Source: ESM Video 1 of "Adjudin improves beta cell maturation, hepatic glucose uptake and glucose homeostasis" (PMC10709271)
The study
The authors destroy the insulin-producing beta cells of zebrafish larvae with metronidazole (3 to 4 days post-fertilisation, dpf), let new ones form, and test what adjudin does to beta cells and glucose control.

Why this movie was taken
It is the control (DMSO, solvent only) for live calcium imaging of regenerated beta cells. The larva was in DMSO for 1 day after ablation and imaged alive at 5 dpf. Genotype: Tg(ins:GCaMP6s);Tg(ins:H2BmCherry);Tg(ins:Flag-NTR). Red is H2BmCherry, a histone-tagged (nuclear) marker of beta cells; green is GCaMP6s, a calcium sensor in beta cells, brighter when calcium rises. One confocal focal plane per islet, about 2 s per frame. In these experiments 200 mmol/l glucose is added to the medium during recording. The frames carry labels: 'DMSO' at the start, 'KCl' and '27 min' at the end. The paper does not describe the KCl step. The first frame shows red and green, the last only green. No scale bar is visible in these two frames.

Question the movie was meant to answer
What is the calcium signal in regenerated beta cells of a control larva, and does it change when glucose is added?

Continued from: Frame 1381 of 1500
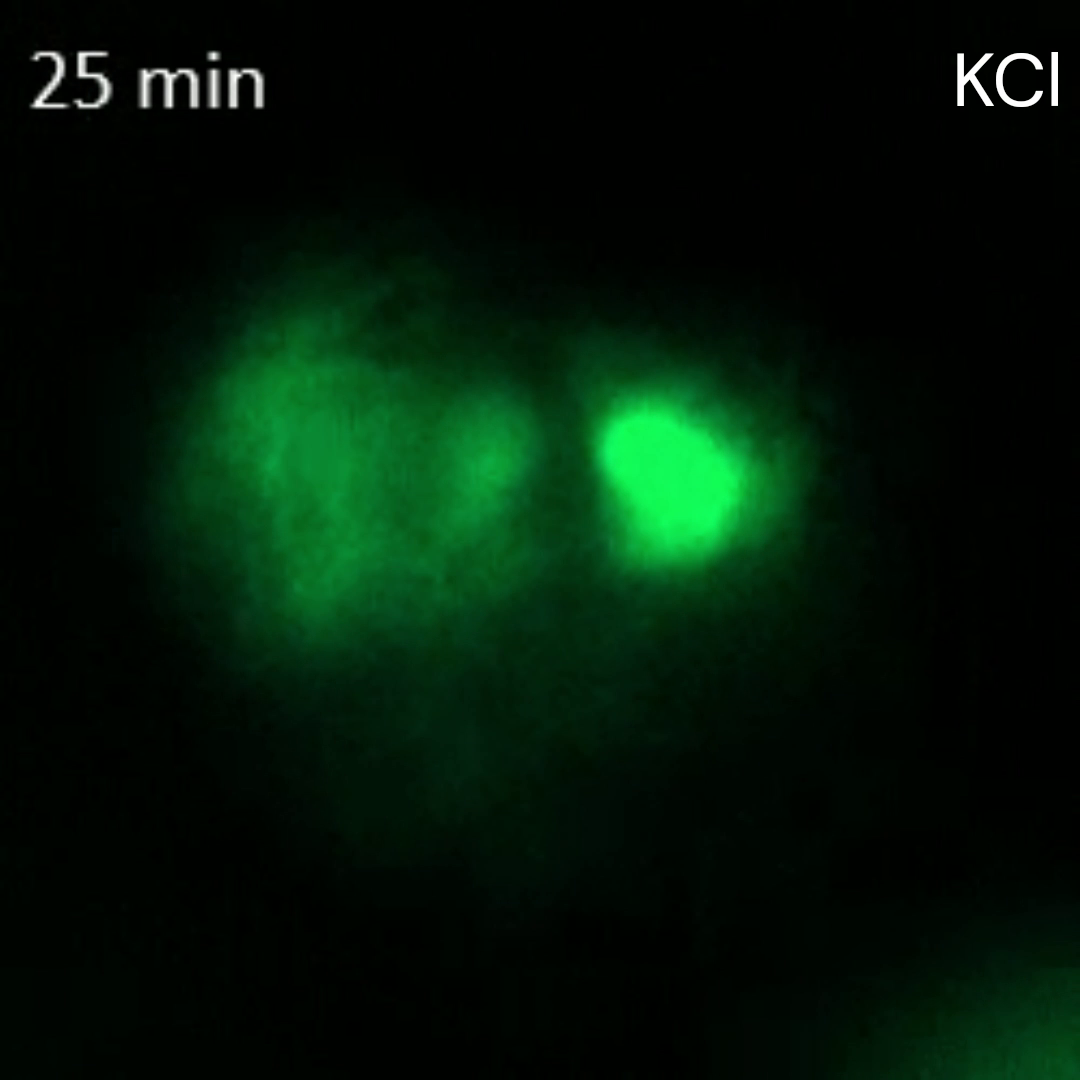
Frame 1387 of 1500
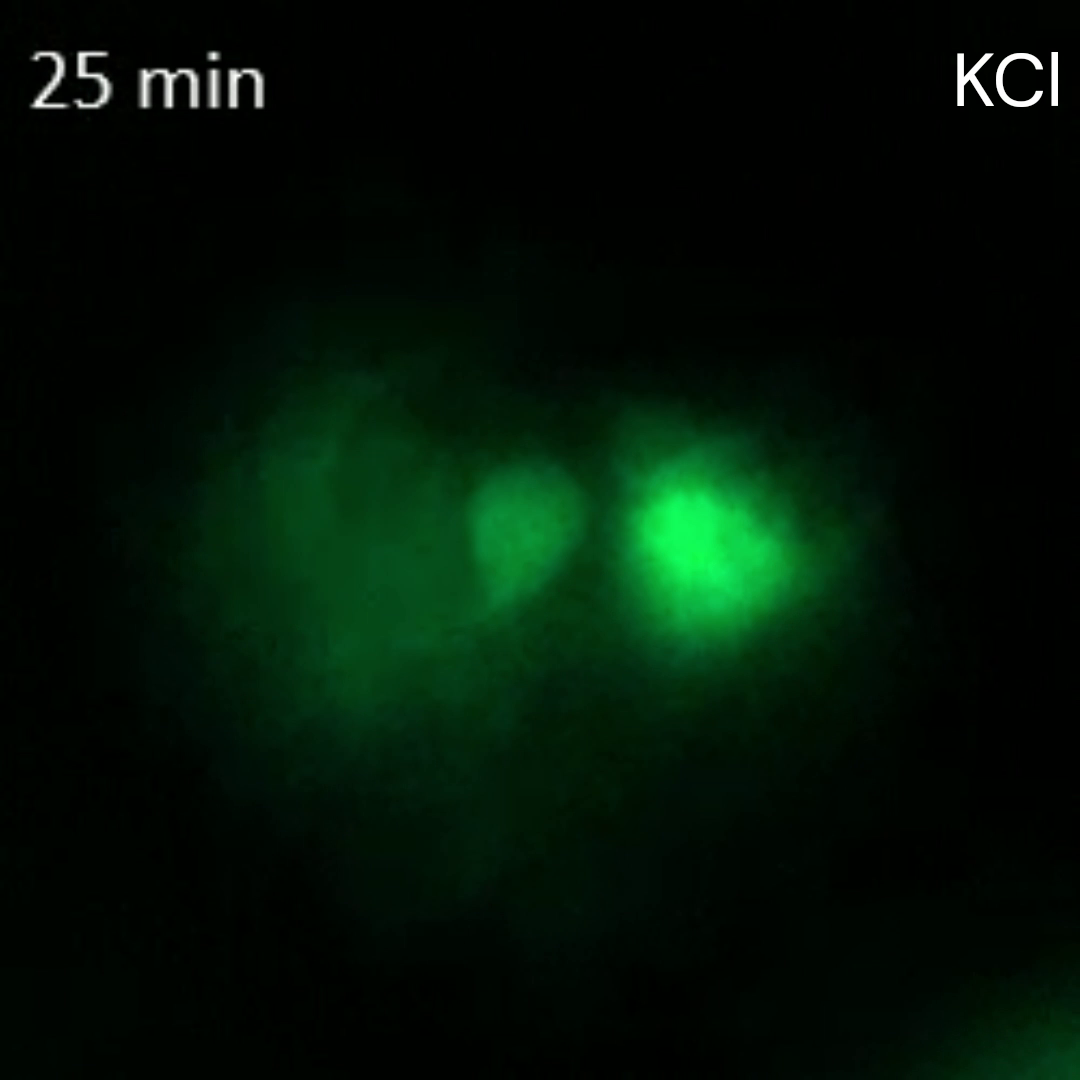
The islet has probably moved through the focal plane in one quick step, while its beta cells still hold the calcium raised under KCl. Within a few seconds, all the cells shift together and the left group dims to a haze. The right-hand cell or cells lose their sharp outline and some of their saturated area, and the central cell sharpens into a smooth teardrop. Calcium clearance would not displace cells or bring one into focus, so these opposite changes need not mean that calcium fell in some cells and rose in another. A gut or body-muscle contraction could have moved the islet; KCl might provoke one by depolarising muscle too, but that is a guess.

The central cell's GCaMP6s is clear but weaker than the right-hand signal, so it may have responded less or carry less sensor. Its sharpening here supports refocusing over the late calcium rise I considered. No dark nucleus shows, perhaps because the plane passes above or below it.

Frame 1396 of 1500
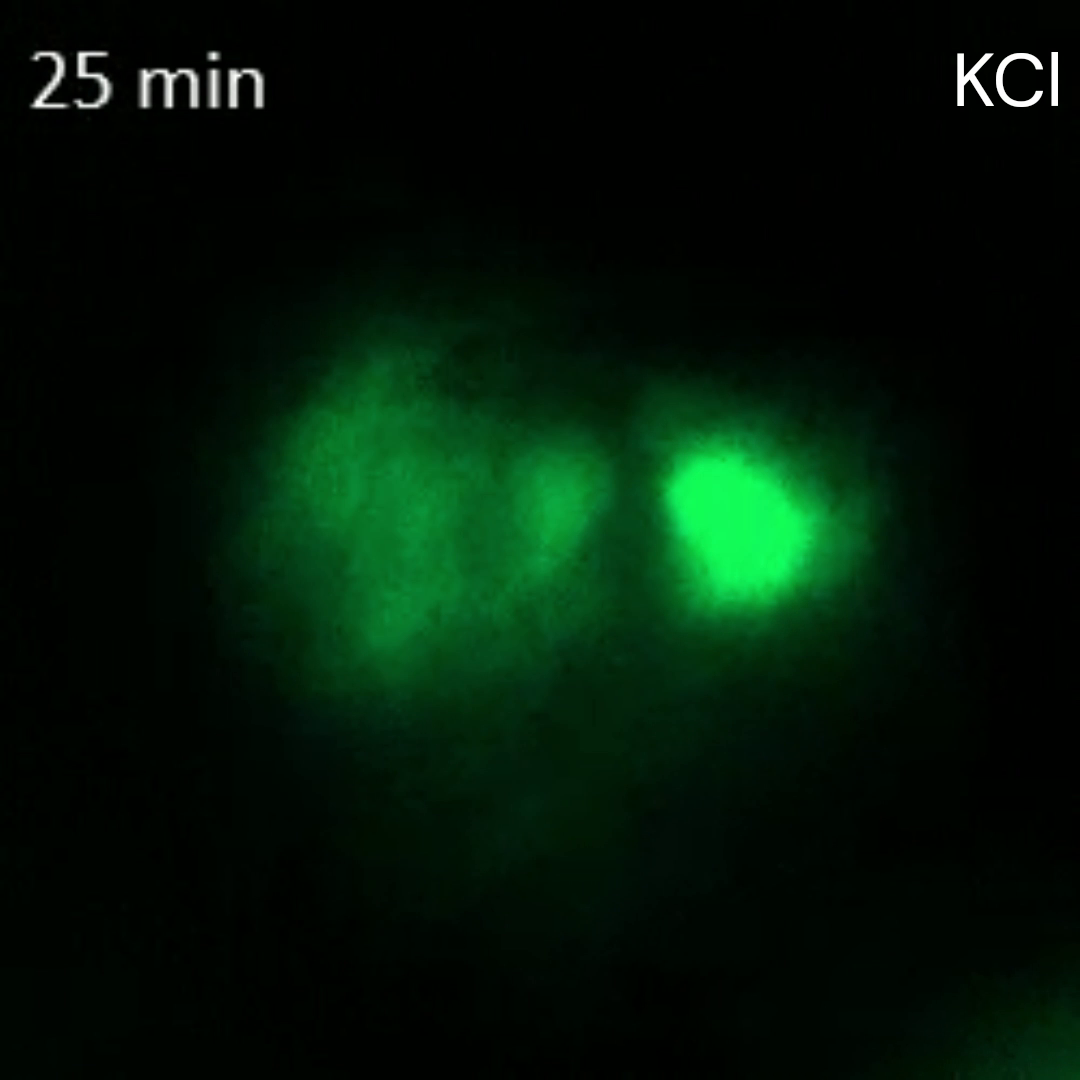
The beta cells are still holding high calcium under KCl, and the islet has slid back through the focal plane within several seconds. As all the cells shift together, the right-hand cell or tight group regains its broad, saturated GCaMP6s signal and a firmer outline, the left group brightens again, and the central cell loses its crisp teardrop edge and partly merges with the left haze. This reverses the last change almost point for point, so the earlier dimming on both sides was probably loss of focus, not calcium clearance.

A synchronous dip and recovery of calcium in the left and right cells is the alternative, but it would not move the cells or blur the central one at the same moment. The quick out-and-back movement would fit a gut or body contraction followed by relaxation, although the muscle is not visible. Saturation still hides any small oscillation in the right-hand cells.

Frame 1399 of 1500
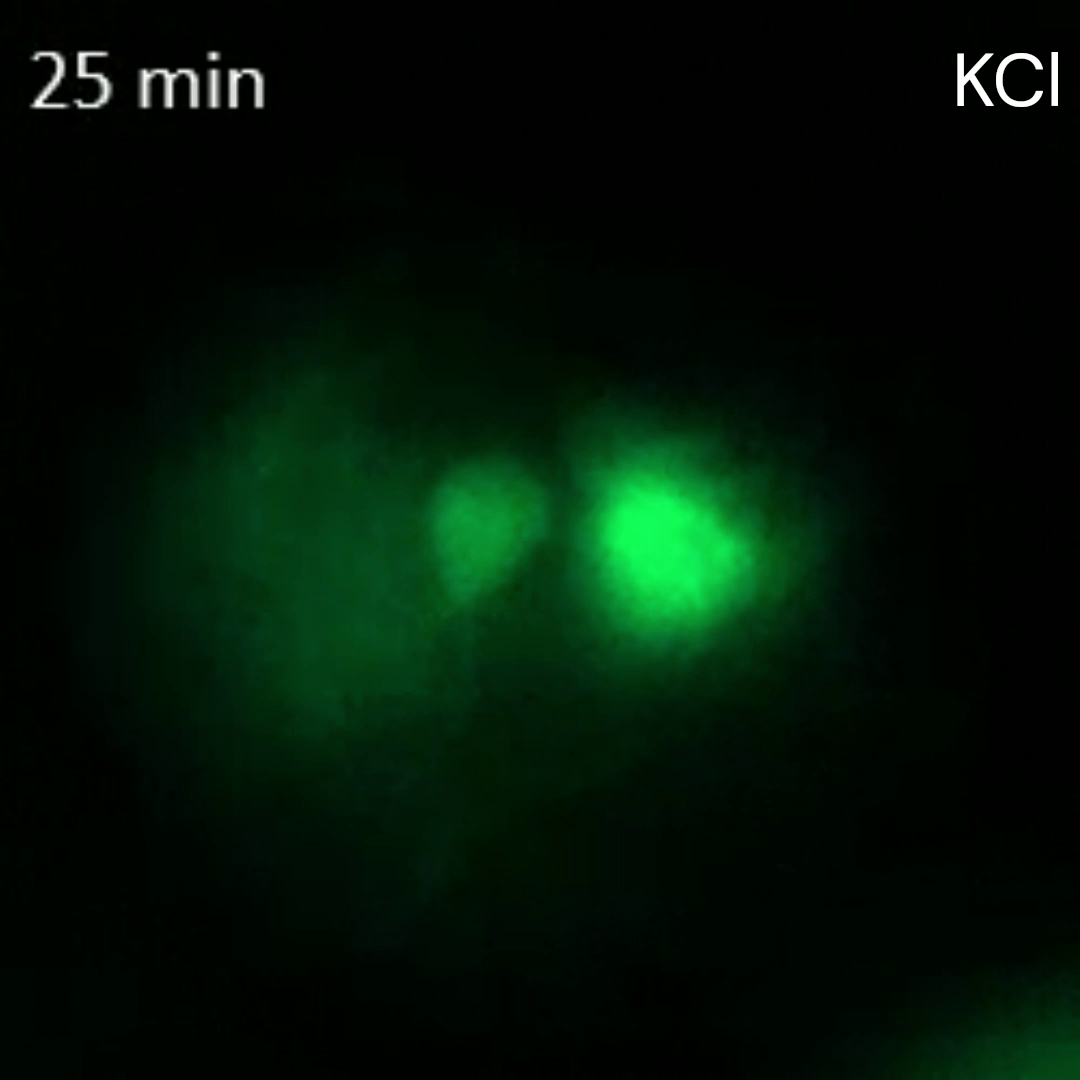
The beta cells still hold high calcium under KCl, while something outside them carries the islet through the focal plane again. Between one image and the next, about seven seconds apart, the left, central and right-hand cells shift together with their spacing nearly unchanged. The left group's GCaMP6s drops by nearly half to a haze, the right-hand cell or tight group blurs around a still-saturated core, and the central cell sharpens into the same teardrop as before.

This return to an earlier arrangement strengthens the movement reading: a calcium oscillation could dim the left group, but would not displace all the cells or bring the same central outline back into focus. What moves the islet is not visible. The gut lies close by and contracts spontaneously by this age (PMC7859111), but body twitches or movement of the whole larva are alternatives, and images this far apart cannot show the rhythm of anything faster.

The central cell looks about as bright as on its last sharp view, so its calcium has probably changed little between them.

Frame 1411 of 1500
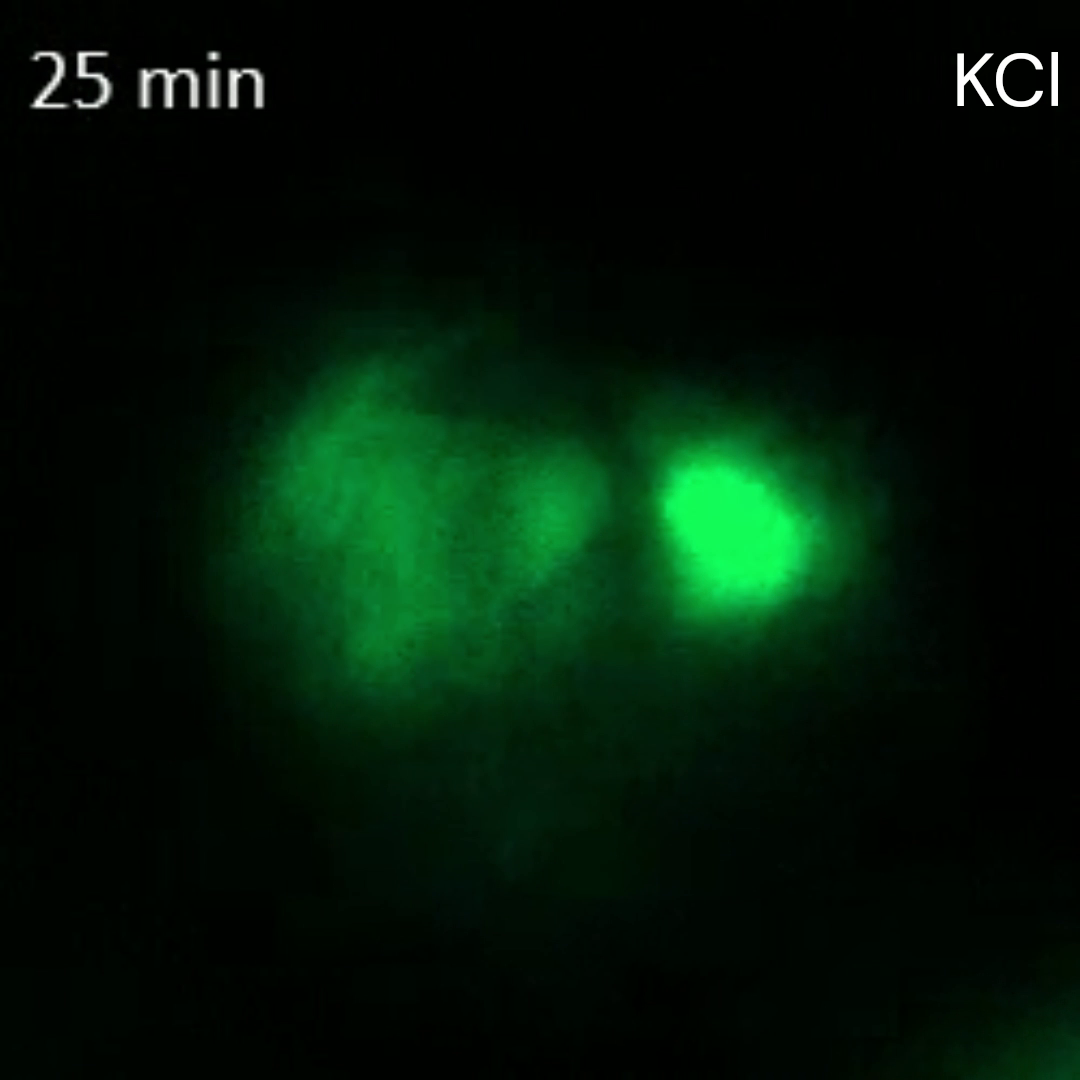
The beta cells still hold the calcium raised under KCl, and the islet is settling back through the focal plane over two successive images, about fourteen seconds. In the first, the left, central and right-hand cells have slid together with their spacing kept. In the second, the larger focus change follows: the left group's GCaMP6s brightens by more than half, the right-hand cell or tight group regains a firm, saturated outline, and the central cell softens and partly merges with the left haze.

Because the left brightening lags the slide, a real calcium rise there is conceivable. However, the central cell blurs and the tissue outside the islet dims at the same time, so islet tilt or depth change explains it better.

The sideways slide and the depth change need not share one cause, and images this sparse do not show how fast either movement was. The driver, whether gut, body muscle or the larva settling, remains a guess.

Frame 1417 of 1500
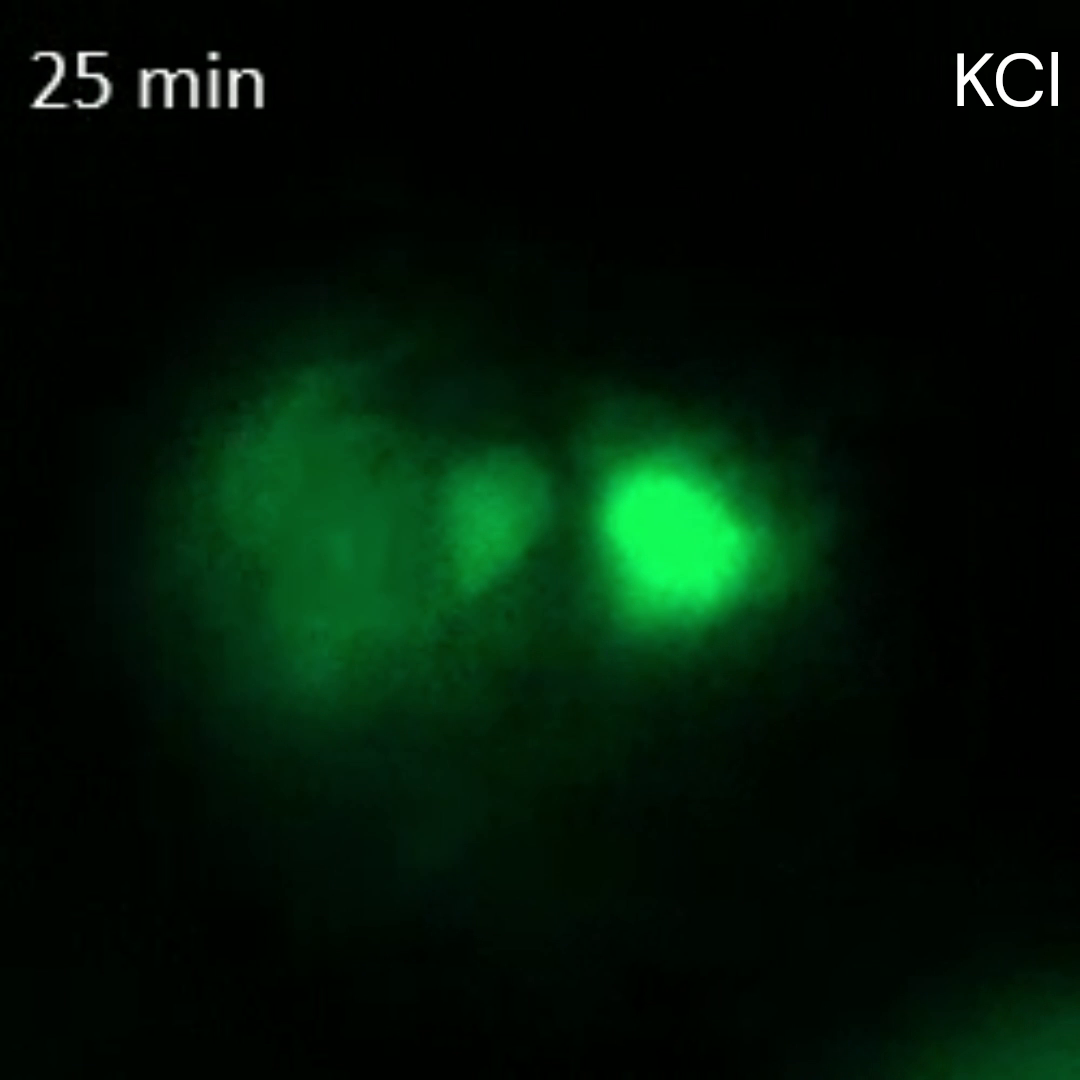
The beta cells still hold the calcium raised under KCl, and the islet is being carried out of its previous focal plane for at least the third time in about half a minute. Over roughly seven seconds the left, central and right-hand cells slide together with their spacing nearly kept. This time the focus change is milder: GCaMP6s in the left group dims by about a quarter and stays clearly visible, the right-hand cell or tight group loses a similar share of its saturated area, the central cell regains its teardrop outline, and the tissue outside brightens.

The same combination at each displacement suggests that these cells lie at different depths. Synchronised calcium clearance would not move them. The displacements recur after roughly 15 to 20 seconds, faster than the one to two gut cycles per minute reported in zebrafish larvae (PMC8821699), and with images about seven seconds apart even this spacing may mislead. Repeated back-and-forth movement still fits steady drift poorly; its driver is not visible.

The central cell has similar brightness each time it sharpens, which supports a fairly steady calcium plateau there, with slow oscillations not excluded.

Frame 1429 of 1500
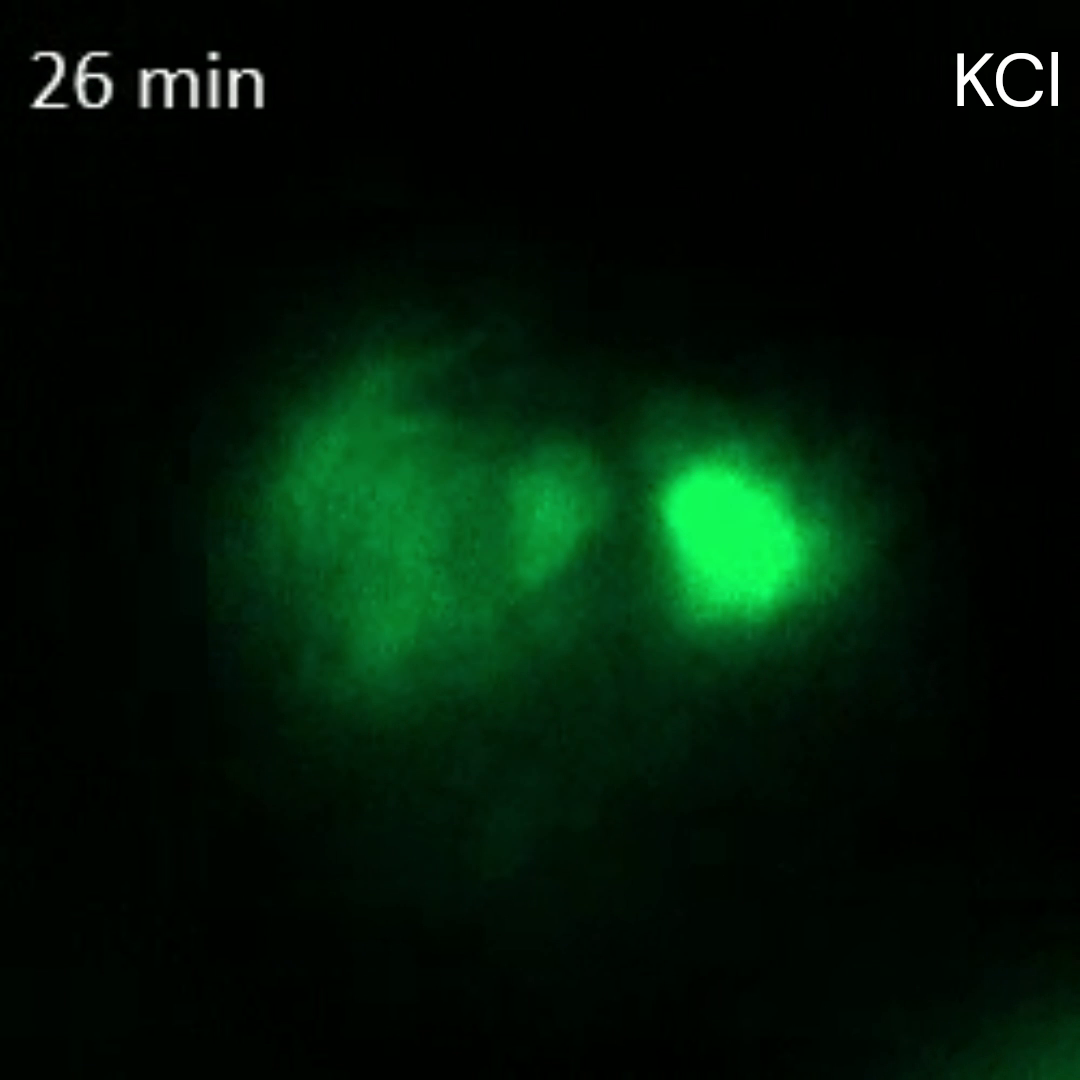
The beta cells still hold the calcium raised under KCl as the islet goes further out of focus and then comes most of the way back, in two successive images about seven seconds apart. In the first the cells slide together, GCaMP6s in the left group dims by a further fifth to a haze, the right-hand cell or tight group loses more than half its saturated area, and the central teardrop becomes crispest. In the next the left group brightens by about half, the right-hand outline firms up and the central cell softens, with little sideways movement.

A shared calcium dip and rebound on the left and right is possible, but it would not blur the central cell, so a depth change still explains this better. Each arrangement is seen in a single image, so how long the cells stayed there is unknown.

The tissue outside dims even as the left group fades, so it partly tracks sideways sliding and is a less reliable focus guide than I had assumed. Muscle contraction remains one possible driver among several.

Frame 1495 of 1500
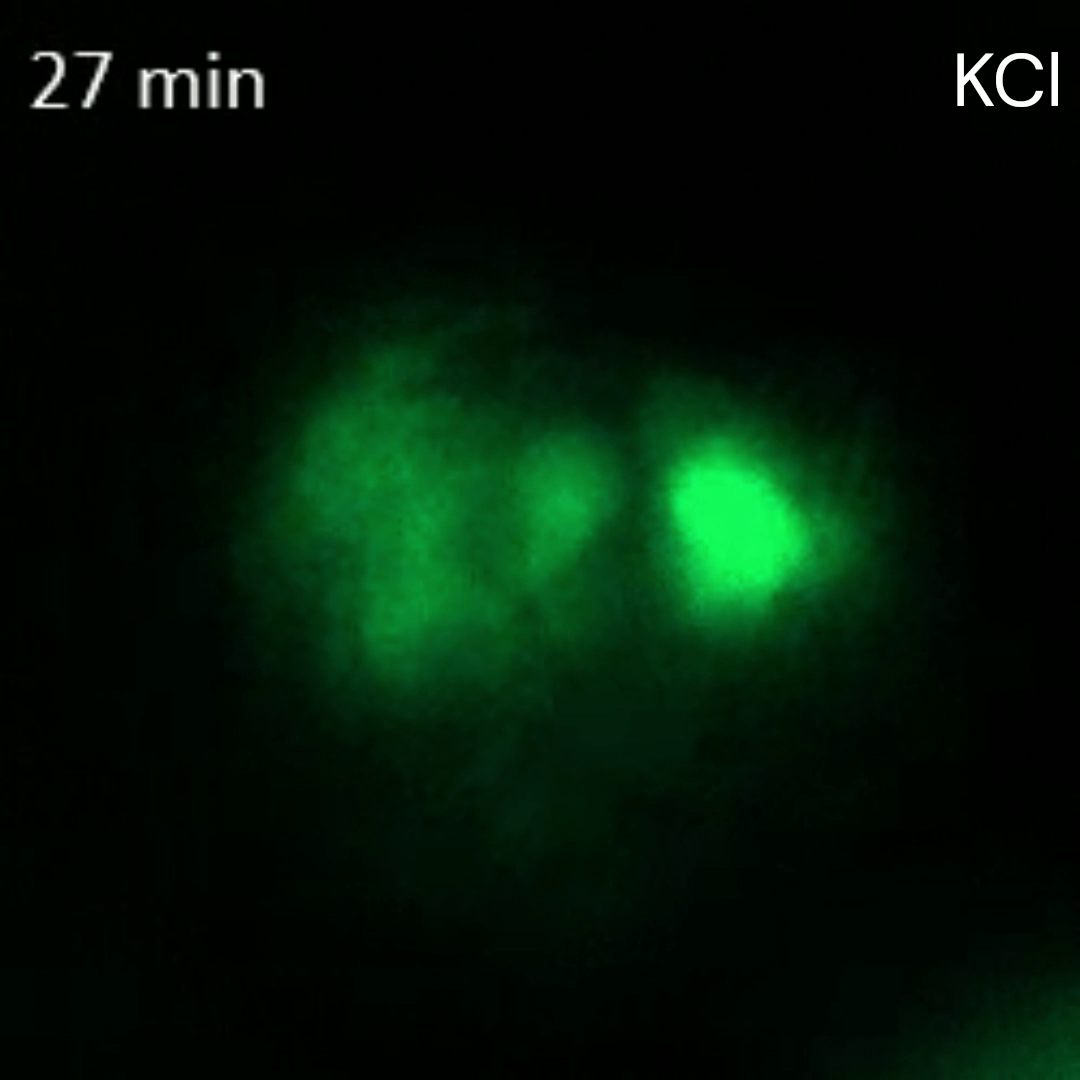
The beta cells end the recording with calcium still high, more than four minutes after the surge under KCl. The right-hand cell or tight group keeps a saturated GCaMP6s core, and the left and central cells stay lit, which fits potassium still holding the membranes depolarised with calcium entry balancing removal.

Over the first half of this interval the left group brightens by about a quarter and the central teardrop softens. From late in the 26 min mark this slowly reverses: the left group loses that gain, the right-hand saturated area falls to less than half, and the tissue outside brightens. The central cell dims slightly as well and sharpens only a little, unlike in the earlier displacements, where it became crisp and kept its brightness. A gentle depth shift and an early decline in calcium are therefore both plausible, and they may be combined. The rapid back-and-forth displacements have stopped.

In this control larva, then, glucose brought no clear calcium response in the cells that could be followed, apart from a small step on the left and centre that cannot be separated from refocusing, whereas KCl showed that at least the right-hand cells can raise calcium. Immature metabolic coupling or poor glucose delivery remain the likely reasons, and this movie cannot separate them.

